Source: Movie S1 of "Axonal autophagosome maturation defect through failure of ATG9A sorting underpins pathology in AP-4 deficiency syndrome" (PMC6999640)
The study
The authors use mice lacking Ap4e1, which encodes a subunit of the AP-4 protein-sorting complex, and neurons cultured from them, to test what loss of AP-4 does to the brain, to axons and to autophagy.

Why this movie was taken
It belongs to a wild-type versus knockout comparison of autophagosomes in the distal axon. Mouse hippocampal neurons in culture were transfected with RFP-LC3, a marker of autophagosomes from early to late stages, and imaged live at 6-7 days in vitro at 37°C by widefield fluorescence. The single panel shows the distal-most 75 µm or so of one axon, in pseudo-colour for RFP-LC3 intensity (presumably dark blue low, yellow-white high). One frame every 1.5 s for 6 min; about 0.133 µm per pixel. Genotype is not labelled; from the file order this is probably the wild type, with Movie S2 the knockout. Which end points to the cell body is not marked.

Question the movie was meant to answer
Do RFP-LC3 structures in the distal axon move, and if so how many, in which direction, how far and how fast?

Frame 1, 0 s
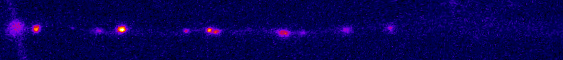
This is the distal part of a hippocampal axon, where neurons build many of their autophagosomes. Known from other work, ATG9A vesicles help a membrane grow around cargo while lipidated LC3 attaches to it. The closed autophagosome often jitters at first, with kinesin and dynein both engaged, then is carried by dynein along the axon's uniformly plus-end-out microtubules toward the soma, fusing with late endosomes and lysosomes on the way. RFP tolerates acid, so RFP-LC3 can mark both new and acidified compartments. AP-4 exports ATG9A from the trans-Golgi network, so its loss could starve the distal axon of a factor needed for autophagosome formation; the recording tests how many LC3 structures there are and how they move.

At this moment the axon, probably wild type, holds roughly ten RFP-LC3 accumulations strung along a faint shaft of presumably cytosolic RFP-LC3. A few are compact and intense, two nearly touch, and others are dim, perhaps smaller or earlier autophagosomes. Some broader, weaker ones could instead be varicosities filled with soluble RFP-LC3, as could the diffuse swelling where another process crosses one end. Beyond the last punctum the shaft fades into background, so that may be the tip, though thinning or defocus would look similar. One frame cannot show motion, and the soma's direction is unmarked.

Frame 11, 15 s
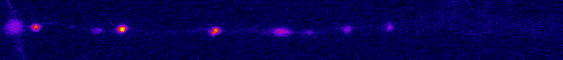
One small RFP-LC3 structure, probably an autophagosome, makes a motor-driven run. It barely shifts for about 3 s, then covers about 1.7 µm in the next 1.5 s, toward the neighbouring close pair and the fading end of the axon, and reaches the pair's rear edge by 6 s. That is over 1 µm/s, too fast and directed for diffusion and within the range of kinesin or dynein. If the fading end is the tip, the run is anterograde and kinesin-driven; otherwise dynein would be the likely motor.

By 8 s it can no longer be resolved beside the pair. The pair itself draws together and shifts slightly forward: up to three peaks are still distinguishable at 13.5 s, and by 15 s they overlap as one compact spot. The organelles may have docked or fused, but mere overlap below the resolution limit would look the same.

A dim structure beside the broad accumulation shifts into it by about 5 s and apparently re-emerges by 12 s, suggesting short bidirectional movement. That accumulation spreads while it dims by about as much as the stationary puncta, so bleaching is the likely reason for the loss. The other accumulations stay put, so perhaps they are tethered, held by opposing motors, or static varicosities.

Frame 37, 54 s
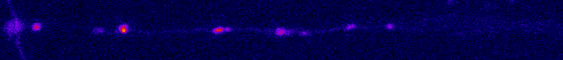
The clustered RFP-LC3 compartments jostle against one another without travelling far, and one then appears to break away. The pair that looked like a single spot resolves into two peaks at 21 s, then overlaps and elongates repeatedly, so its closing at 15 s was not lasting fusion of the whole cluster. By 54 s a smaller, dimmer punctum sits roughly a micrometre from the main body, on the side of the fading end. It may be the earlier runner, hidden beside the brighter organelles since 8 s, now re-emerging; a fragment budding from the cluster would look similar. Such short shifts fit opposing kinesin and dynein, or loose tethering, but the motors are not visible here.

The other accumulations hold position, with no long-range run evident. The brightest spots gradually dim, more probably from bleaching and focus drift than from LC3 loss.

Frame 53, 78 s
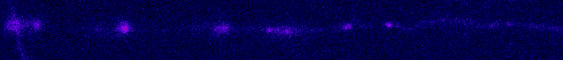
The small RFP-LC3 compartment separates from its cluster and makes a sustained run, covering about 5 µm between 54 and 70 s at roughly 0.3 µm/s. It then stalls beside the broad accumulation, staying there through 78 s as a still distinguishable spot. Such steady, one-way progress suggests microtubule motor transport, slower than the earlier dash. The stop could reflect tethering, opposing motors or crowding in a varicosity; the frames show no fusion. Its neighbour's dim satellite, on the far side, appears to move back into the accumulation, which elongates by 70 s. Most other structures remain in place.

At 78 s the bright spots blur together while the shaft beyond the last punctum sharpens, so their abrupt dimming is mainly a focus change. The axon visibly continues to the edge of the field, correcting my earlier suggestion that its tip might lie just past that punctum. The run's direction relative to the soma, and hence its likely motor, remains unresolved.

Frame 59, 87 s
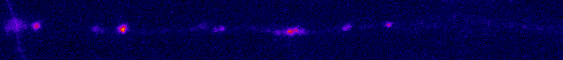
A second, brighter RFP-LC3 compartment, probably an autophagosome, leaves the same cluster and travels the same way as the earlier runner. It emerges around 80-81 s, crosses about 7 µm by 87 s at just over 1 µm/s on average, and is fastest between 82 and 84 s, at roughly 2 µm/s. That fast, one-way motion fits a microtubule motor with little opposition. The cluster it leaves is much dimmer, so this organelle probably carried much of its RFP-LC3; sharper focus also exaggerates the runner's brightness.

The first runner edges into the broad accumulation by about 82 s, before the second arrives. The newcomer then keeps moving inside it with a second peak close ahead, perhaps the first runner, so the accumulation does not stop it. Overlap here does not show fusion.

Every clear run so far goes one way. Given the known retrograde bias, dynein pulling toward a soma on that side now seems likelier than kinesin, but this remains inference.

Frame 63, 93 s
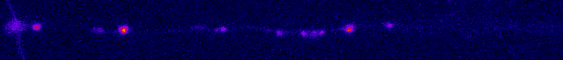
The bright RFP-LC3 compartment leaves the broad accumulation and keeps going the same way, covering about 7-8 µm in 6 s at a nearly even 1.2-1.4 µm/s. A steady run through a crowded stretch fits a microtubule motor, probably dynein, working with little opposition. The compartment probably emerges as the intense spot at 88 s, although its brief overlap with the peak ahead leaves its identity slightly uncertain. By 93 s it coincides with the next punctum, which had stayed put; whether it docks, fuses or passes cannot yet be told.

The broad accumulation now stretches out and resolves into several parts, so it is not just one static varicosity as I suggested earlier. One dim punctum stays behind, another creeps about 1.4 µm the same way after 88 s, and a diffuse portion lies farther along. The runner may have pulled material with it, or the crowded organelles may be moving independently. The remaining puncta hold position.

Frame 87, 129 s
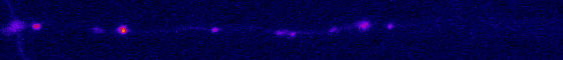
The fast RFP-LC3 compartment stops at the punctum it reached at 93 s, and the joint structure then both gains and loses parts. Material from the former broad accumulation follows it up at roughly 0.4-0.6 µm/s and joins by 99 s, raising the joint signal by nearly half. Between 112 and 117 s a dim punctum splits off the rear and backs away about 2 µm. Opposing motors or slack tethers could separate organelles that had only been lying together, so this argues against lasting fusion of all of them, although a fragment leaving one compartment would look similar.

The joint structure stays within about half a micrometre until about 120 s, then advances about 1.5 µm between 123 and 129 s, becoming dimmer and more diffuse. RFP tolerates acid, so local defocus, movement or separating contents are likelier causes than acidification.

Farther back, the punctum that had crept forward earlier reverses, moving about 2 µm toward its stationary neighbour between 117 and 129 s. Two organelles have now moved opposite to the runs, which suggests that opposing motors can act here and weakens my purely one-way picture. The other bright puncta remain in place.

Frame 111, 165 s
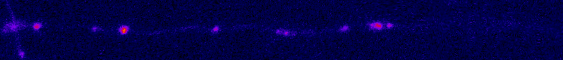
The fast compartment's group finishes a forward step and then parks. It advances about 1.5 µm between 129 and 132 s, at roughly 0.5 µm/s, then stays within about half a micrometre through 165 s, just short of the next punctum, which holds position. The dim punctum behind advances about 1.3 µm by 141 s and stalls too; since other puncta stay put, this is local movement rather than drift of the whole axon. Motors may be pulling against tethers or crowding. The leading group regains a bright core by about 142 s, with a fainter trailing part, so its dimming was mostly defocus rather than LC3 loss; several touching organelles or one elongated compartment remain possible.

An RFP-LC3 organelle travels along the crossing process. It enters the field at 159 s, passes straight through the diffuse swelling at 160-162 s and continues out the other side, covering about 6 µm by 165 s. It averages 1 µm/s, slowing to about half that inside the swelling, so a motor carries it and the swelling does not trap it. Its direction says nothing about polarity in the main axon.

The punctum that reversed settles beside its neighbour, without clear fusion.

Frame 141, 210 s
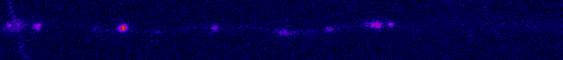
A dim RFP-LC3 compartment, the one that had stalled behind the parked leading group, now reverses. It barely moves until about 185 s, then backs up some 2.3 µm by 207 s, fastest between 188 and 195 s at roughly 0.2 µm/s, and pauses. The leading group and the other bright puncta hold position, so the axon itself is not shifting. A further reversal strengthens the case that opposing motors act on these organelles, with pauses when neither wins; recoil of a tether is another possibility.

The dim punctum beside the brightest one appears to lose part of its RFP-LC3 by transport. It leans toward its neighbour at 193.5 s, and at 195 s a faint streak lies between the two, probably an organelle moving at about 1 µm/s in the direction of the earlier long runs. The streak is gone by 196.5 s, and what stays behind has dimmed by about a quarter while the other puncta have barely changed, so bleaching or defocus alone does not explain the loss. The departing part may have joined the brightest punctum, but any gain there is within noise.

The leading group stays parked, its core brightening and fading without a lasting trend, and it remains separable from the next punctum, so no fusion is evident. The organelle on the crossing process leaves the field by about 168 s.

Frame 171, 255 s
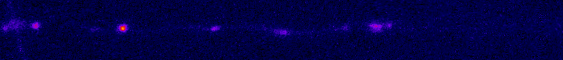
The dim RFP-LC3 compartment behind the parked group shuttles instead of committing to a direction. It advances nearly 2 µm toward the group by 218 s, slips back about 1.5 µm by 230 s, hesitates, then advances about 1.6 µm between 245 and 255 s. Its average speeds are only 0.1-0.2 µm/s, far below the earlier fast run, while its neighbours hold position. Such repeated reversals fit kinesin and dynein alternately winning on one organelle, or an elastic tether, and weaken the idea of a single recoil. Known from other work, axonal autophagosomes move bidirectionally at first, before processive dynein-driven transport to the soma [PMC12005456], but this marker cannot show this one's maturity.

A weak spot also travels through the diffuse swelling along the line of the main axon. It stands out on the side facing the nearest punctum at 232 s, crosses about 3.5 µm to the field edge by 245 s at roughly 0.3 µm/s, and lingers there. So the swelling is not filled only with soluble RFP-LC3, and this is the longest movement so far opposite to the main runs. If that part belongs to the same axon, either direction is open to longer trips.

The leading group stays parked and separable from the next punctum. It stays sharp at 225 s while the other spots blur, then blurs as they recover, so these brightness swings are focus changes. The dim punctum beside the brightest one is still faintly present, so it lost only part of its LC3.

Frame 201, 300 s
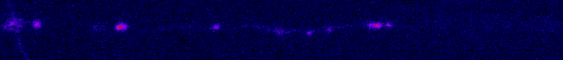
A small RFP-LC3 compartment, probably an autophagosome, breaks away from what remained at the former broad accumulation. It begins to separate around 280 s, is a second peak about 2 µm from the stay-behind material at 285 s, and covers another 1.3 µm or so by 286.5 s, a brief burst of nearly 1 µm/s. It then slows sharply and almost stops by 292-300 s. The source dims as it leaves, consistent with losing a share of its RFP-LC3. The axon also sharpens around 285 s, but focus cannot explain the displacement past fixed neighbours. It is probably the organelle that backed into this site at 120-135 s, since the front component of the site's double peak is the part that leaves, and it halts almost exactly where that organelle had rested before. The trip is therefore probably part of a slow to-and-fro, and adds little to the case for one-way transport. A motor burst followed by a stop at a preferred place, perhaps a tether or a crowded spot, would explain it.

Ahead of it, the shuttling compartment reverses again, backing up about 2 µm between 255 and 270 s, then largely pausing. The two organelles now sit roughly 2.5 µm apart, without contact.

The parked group and next punctum stay separate; their blurring and recovery is a focus change. The other main puncta hold position.

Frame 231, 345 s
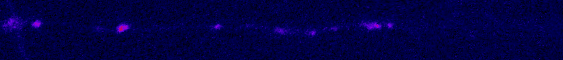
The parked group pulls apart and closes up again, showing that its RFP-LC3 structures had not settled into one rigid compartment. It stretches backward at 322 s, and by 327 s two parts sit about 2 µm apart. The rear one has moved back, while the front one stays beside the next punctum. The gap narrows to about 1.5 µm at 334 s, reopens to more than 2 µm at 340 s, then closes by 345 s. The bright core dims as the group spreads while other puncta stay sharp, so here the signal is being redistributed rather than defocused. This to-and-fro favours two or more loosely associated autophagosomes, the rear one probably pulled by opposing motors, though a single compartment stretching and recoiling remains possible.

Just behind, the dim shuttling compartment backs up about 1 µm by 325 s, approaching the recently released organelle without merging, then advances about 1.6 µm by 335 s and stops. It has finished this advance while the rear part of the group is still shifting back and forth, so the two appear to move independently. The recently released organelle nearly stalls, and the other main puncta hold position.

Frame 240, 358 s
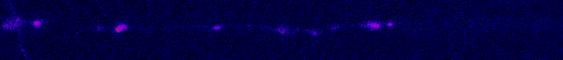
The RFP-LC3 compartments pause as the recording ends. The shuttling compartment, which had advanced shortly before, now holds its place, and the organelle released around 285 s creeps less than half a micrometre. The parked group contracts into a compact core by 348-351 s, then regains a faint rearward extension by 357 s without separating again or merging with the next punctum. Loose tethering or balanced motors would explain such small adjustments. A weak peak shifts by less than a micrometre within the diffuse swelling, and nothing leaves it; the swelling probably holds an organelle as well as soluble RFP-LC3.

Over six minutes, then, this axon transported only a few of its LC3 structures. The clear long runs shared one direction, from about 0.3 to over 1 µm/s, while others shuttled over 1-3 µm or stayed put; one weak spot went about 3.5 µm the other way through the swelling. That mix fits autophagosomes alternating between opposed motors and sustained transport, probably by dynein. Without the soma's position, retrograde transport remains an inference, and one axon cannot show what AP-4 contributes.

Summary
Known from other work, distal axons build autophagosomes and dynein carries them toward the soma, often after an early bidirectional phase [PMC12005456]. This axon began with about ten RFP-LC3 structures, and most of them stayed put. A small one dashed about 2.5 µm into a cluster at 3-6 s. The cluster then released two organelles in the same direction. The first, perhaps the same small one, covered about 5 µm between 54 and 70 s. The second left around 80 s, passed through a broad accumulation and ran about 16 µm by 93 s, and material from that accumulation followed it by 99 s. The second stopped at another punctum, moved forward with it and parked just short of the next. A dim compartment split off this group's rear at 112-117 s and shuttled about 2 µm in both directions until about 335 s. Another organelle backed into the broad site at 120-135 s and probably left it again at 282-291 s, returning to where it had rested. At 195 s part of a dim punctum apparently darted toward the brightest one. The parked group opened at 322 s, narrowed, reopened and closed by 345 s, which suggests separate organelles loosely held. No fusion or new autophagosome formation could be established. Focus drift and probable bleaching caused much of the dimming.

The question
The movie answers this largely, except for direction relative to the soma. RFP-LC3 structures clearly move, but only about four to six of roughly ten travelled beyond local jitter; the count is uncertain because identities are lost in clusters. The long runs (54-70 and 80-93 s) and the short dashes (3-6, 195 and 285-287 s) went away from the diffuse swelling. Movements the other way were slower: about 2-3 µm backing (112-135, 185-207 s) and one weak spot crossing about 3.5 µm of the swelling at 0.3 µm/s (232-245 s). Distances ranged from about 2 to 16 µm. Runs went at 0.35 to 1.3 µm/s, briefly about 2, and shuttling at 0.1-0.2 µm/s. A further organelle crossed the field on another process at about 1 µm/s (159-168 s). The frames at 0, 78, 129 and 358 s show the redistribution. The soma's side is unmarked, so retrograde transport remains inferred. One axon of unlabelled genotype cannot show AP-4's effect; in an earlier study, LC3B structures were less mobile in axons lacking AP-4 [PMC5940238].

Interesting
First, organelles leaving the same cluster behaved differently: the first moved slowly and stalled at the broad accumulation, while the second passed through it at over 1 µm/s. They may differ in maturity or motor adaptors. The difference is clear, its cause a guess. Dual-colour imaging of LC3 with LAMP1 or JIP adaptors, or a pH-sensitive tandem LC3, would test it.

Second, organelles stopped or turned repeatedly at the same places: the one that left the broad site probably halted twice within about half a micrometre of one spot, and the shuttling one turned at similar limits. These places could be boutons, microtubule ends, tethers or simply crowded stretches. The repeats are few, so chance is not excluded. Imaging with a synaptic-vesicle marker and EB3 comets, then comparing pauses with randomised positions, would test this; EB3 would also reveal axon polarity.

Third, the parked group separated by about 2 µm, nearly closed, separated again and came back together. Tethers or opposing motors could hold distinct organelles together, though one stretching compartment is possible. The separation is fairly certain, its mechanism is not. Super-resolution imaging, photoactivating one part to see whether label spreads, or acute dynein inhibition could distinguish these.

